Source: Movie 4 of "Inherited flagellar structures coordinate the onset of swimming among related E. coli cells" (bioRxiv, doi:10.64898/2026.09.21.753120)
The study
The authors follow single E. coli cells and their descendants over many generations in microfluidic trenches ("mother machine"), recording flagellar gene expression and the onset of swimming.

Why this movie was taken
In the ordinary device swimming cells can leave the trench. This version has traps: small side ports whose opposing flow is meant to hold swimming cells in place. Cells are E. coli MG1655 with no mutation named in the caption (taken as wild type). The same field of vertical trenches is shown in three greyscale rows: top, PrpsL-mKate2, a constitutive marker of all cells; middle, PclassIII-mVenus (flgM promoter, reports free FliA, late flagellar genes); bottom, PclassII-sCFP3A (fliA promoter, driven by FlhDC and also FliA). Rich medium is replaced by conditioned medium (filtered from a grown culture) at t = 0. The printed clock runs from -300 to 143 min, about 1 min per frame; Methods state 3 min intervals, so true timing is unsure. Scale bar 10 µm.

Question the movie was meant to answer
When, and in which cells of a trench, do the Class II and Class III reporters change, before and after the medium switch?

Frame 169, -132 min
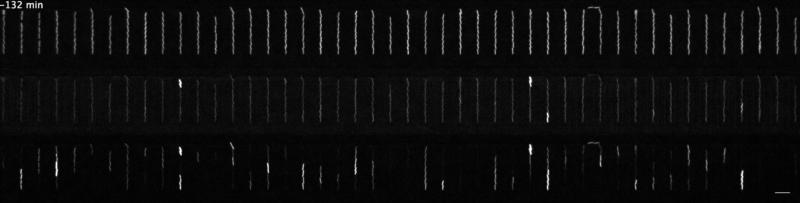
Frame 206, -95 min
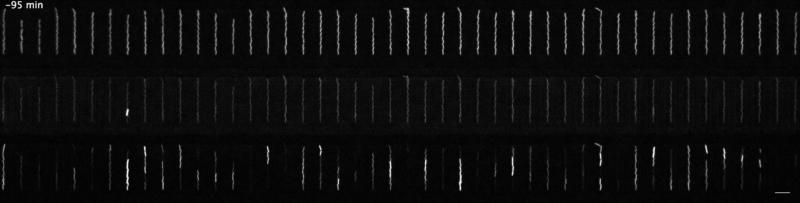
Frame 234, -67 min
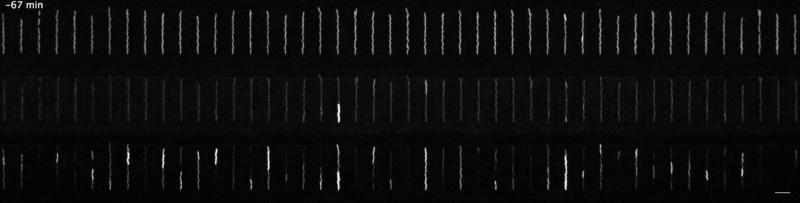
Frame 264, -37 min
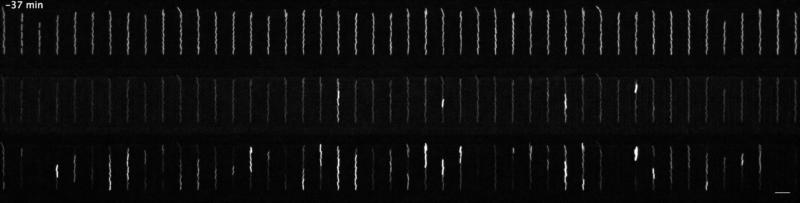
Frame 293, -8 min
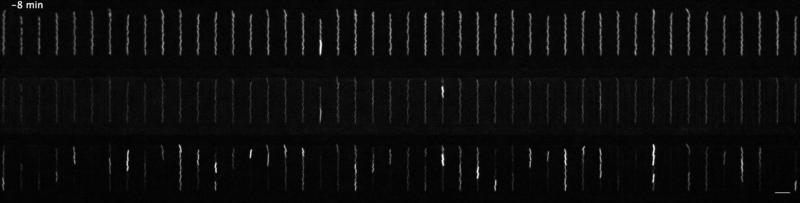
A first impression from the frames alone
A growing lineage stays Class II-silent after the medium change, although it pulsed in rich medium. In every sampled close-up from frame 114 to 444, this lineage shows no visible PclassII signal, while about 30 of 46 trenches are positive at any moment and the lineages on both sides fire repeatedly. It has PrpsL and basal PclassIII signal and a full column. It was also one of the few clearly PclassII-positive lineages near frame 13, so its reporter and FlhDC pathway worked then. Chance silence this long seems unlikely if all lineages were equivalent, though the samples are correlated in time and I picked the trench after the fact. A mutation fixed in the mother cell, a long-lived heritable off state, or poor access of conditioned medium could each explain it. The notes treat lineages as equivalent and do not mention a non-responder.

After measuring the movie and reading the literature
One growing bacterial lineage stopped showing flagellar reporters
In 1 of 46 channels the bacteria kept growing normally for about 27 generations without once lighting up their flagellar-gene reporter, while the other 45 flashed repeatedly; the likeliest but untested reason is that this family lost the small plasmid carrying the reporters, so its flagellar genes may not have been off at all.

The silent lineage is real, but its cause is untested, and it is one trench of 46 in one movie. The test that would decide, recovering the cells and looking for the reporter plasmid, cannot be done on a movie.

What is seen. Trench 45 starts with a Class II pulse filling the column including the mother cell, which dilutes away by frame 32. In frames 140-444 its brightest CFP is 5 grey levels, the level of cell-free lanes; each of the other 45 trenches reaches 51-169. Its gap is 305 frames, the next longest 57. The cells are healthy and saw the medium: growth fell at frames ~97-104 in step with the field. With 3 min frames that drop is t=0, and the doubling time of about 34 min fits the paper's conditioned-medium range, so the printed clock is probably wrong. The silence spans about 27 generations, against a published mean Class II off time of 2.93 (Fig S5A). Chance is unlikely even after allowing for 46 trenches.

The loss seems to include both reporters. The CFP floor is below that of ordinary off cells, and 0 weak Class III flickers were seen where 4.1 were expected, although one was present near frame 73. That second point is modest, as flickers are correlated.

What is inferred. Both reporters share one low-copy pSC101-origin plasmid, and no antibiotic is mentioned for the chip media. With about five copies (PMC5785507) and random partition, about two of 46 mothers should lose it here; one went dark. Mutation of flhDC is much rarer. I put plasmid loss at 60%, a pathway mutation at 20%, a heritable off state at 8%.

What went against this. The yellow floor stayed: 5-11% below trend, within or near the scatter of other trenches. It scales with red and hardly depends on CFP level, which permits a reporter-independent floor but does not show one. In Movie 3, 2 of 89 surviving trenches grow and never light, but from the first frame, so they do not repeat the pulse-then-silence pattern, and their floor is not lower than other off cells. Movie 9 showed no such trench.

I found no silent lineage in the text passages, supplement or nine figures examined. The point is practical and small: this one lineage should not be read as biological silence, nor counted in off-time statistics, before its reporter is checked.

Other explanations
1. Heritable loss of the flagellar pathway (flhDC or its upstream region, mutation or IS insertion), ~20%. For: silences both reporters with normal growth, and needs no change in YFP floor. Against: ~2000 mother generations at ~1e-6 per generation (approximate, established knowledge) make it rare. No sequence data.
2. Long-lived heritable off state in genetically normal cells, ~8%. For: 2 of 89 silent trenches in Movie 3. Against: 0 of 45 other trenches here silent beyond 57 frames; no reversion; CFP floor below ordinary off cells.
3. CFP cassette damage only, ~6%. Against: weak YFP bumps also absent (0 against 4.1 expected; Poisson ~0.016, but bumps are correlated, so modest). Lack of strong Class III pulses is uninformative: many trenches lack them.
4. Ordinary chance, ~3%. Published mean off time 2.93 generations (Fig S5A) gives ~1e-4 for one mother, ~0.005 after 46 trenches. The real tail is heavier than exponential (one 189-frame mother-zone gap), so this is not zero.
5. Medium access, illumination, edge, scale bar or cell replacement, ~3% together. Growth slowed on time, outer trench 46 pulses, the bar lies below the measured rows, the early pulse was seen at this place.

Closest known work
Nearest opened: PMC5785507 (passages read): pSC101 origin held at ~5 copies per cell, with a plate test of plasmid retention over 60 generations. Same replicon type; no single-cell lineages, no flagellar reporters. What is left as new is only one filmed lineage whose pulsing reporters go dark and stay dark, cause unknown. Abstracts only: PMC10899753 (single-cell view of induced plasmid curing), PMC9632041 and PMC3061898 (plasmid-free or non-productive cells in culture), PMC8652233 and PMC11237407 (spontaneous mutations raising motility, opposite direction). An earlier mother-machine paper on flagellar pulses is recalled from memory but was not found, so not tested.

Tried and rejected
Medium not reaching trench 45: rejected. Poor growth: rejected, 31 to 37 of 46 trenches are slower after the switch. Pulses in unsampled frames: none after frame 32 reached 8. Missing strong Class III pulses as evidence: dropped, common elsewhere. YFP floor as a plasmid-loss test: tried three ways, inconclusive. Dating the loss from CFP dilution: too noisy, roughly frames 40-100. Movie 9 dim trenches: empty. Movie 1 as a Mot++ control: cells leave too soon.

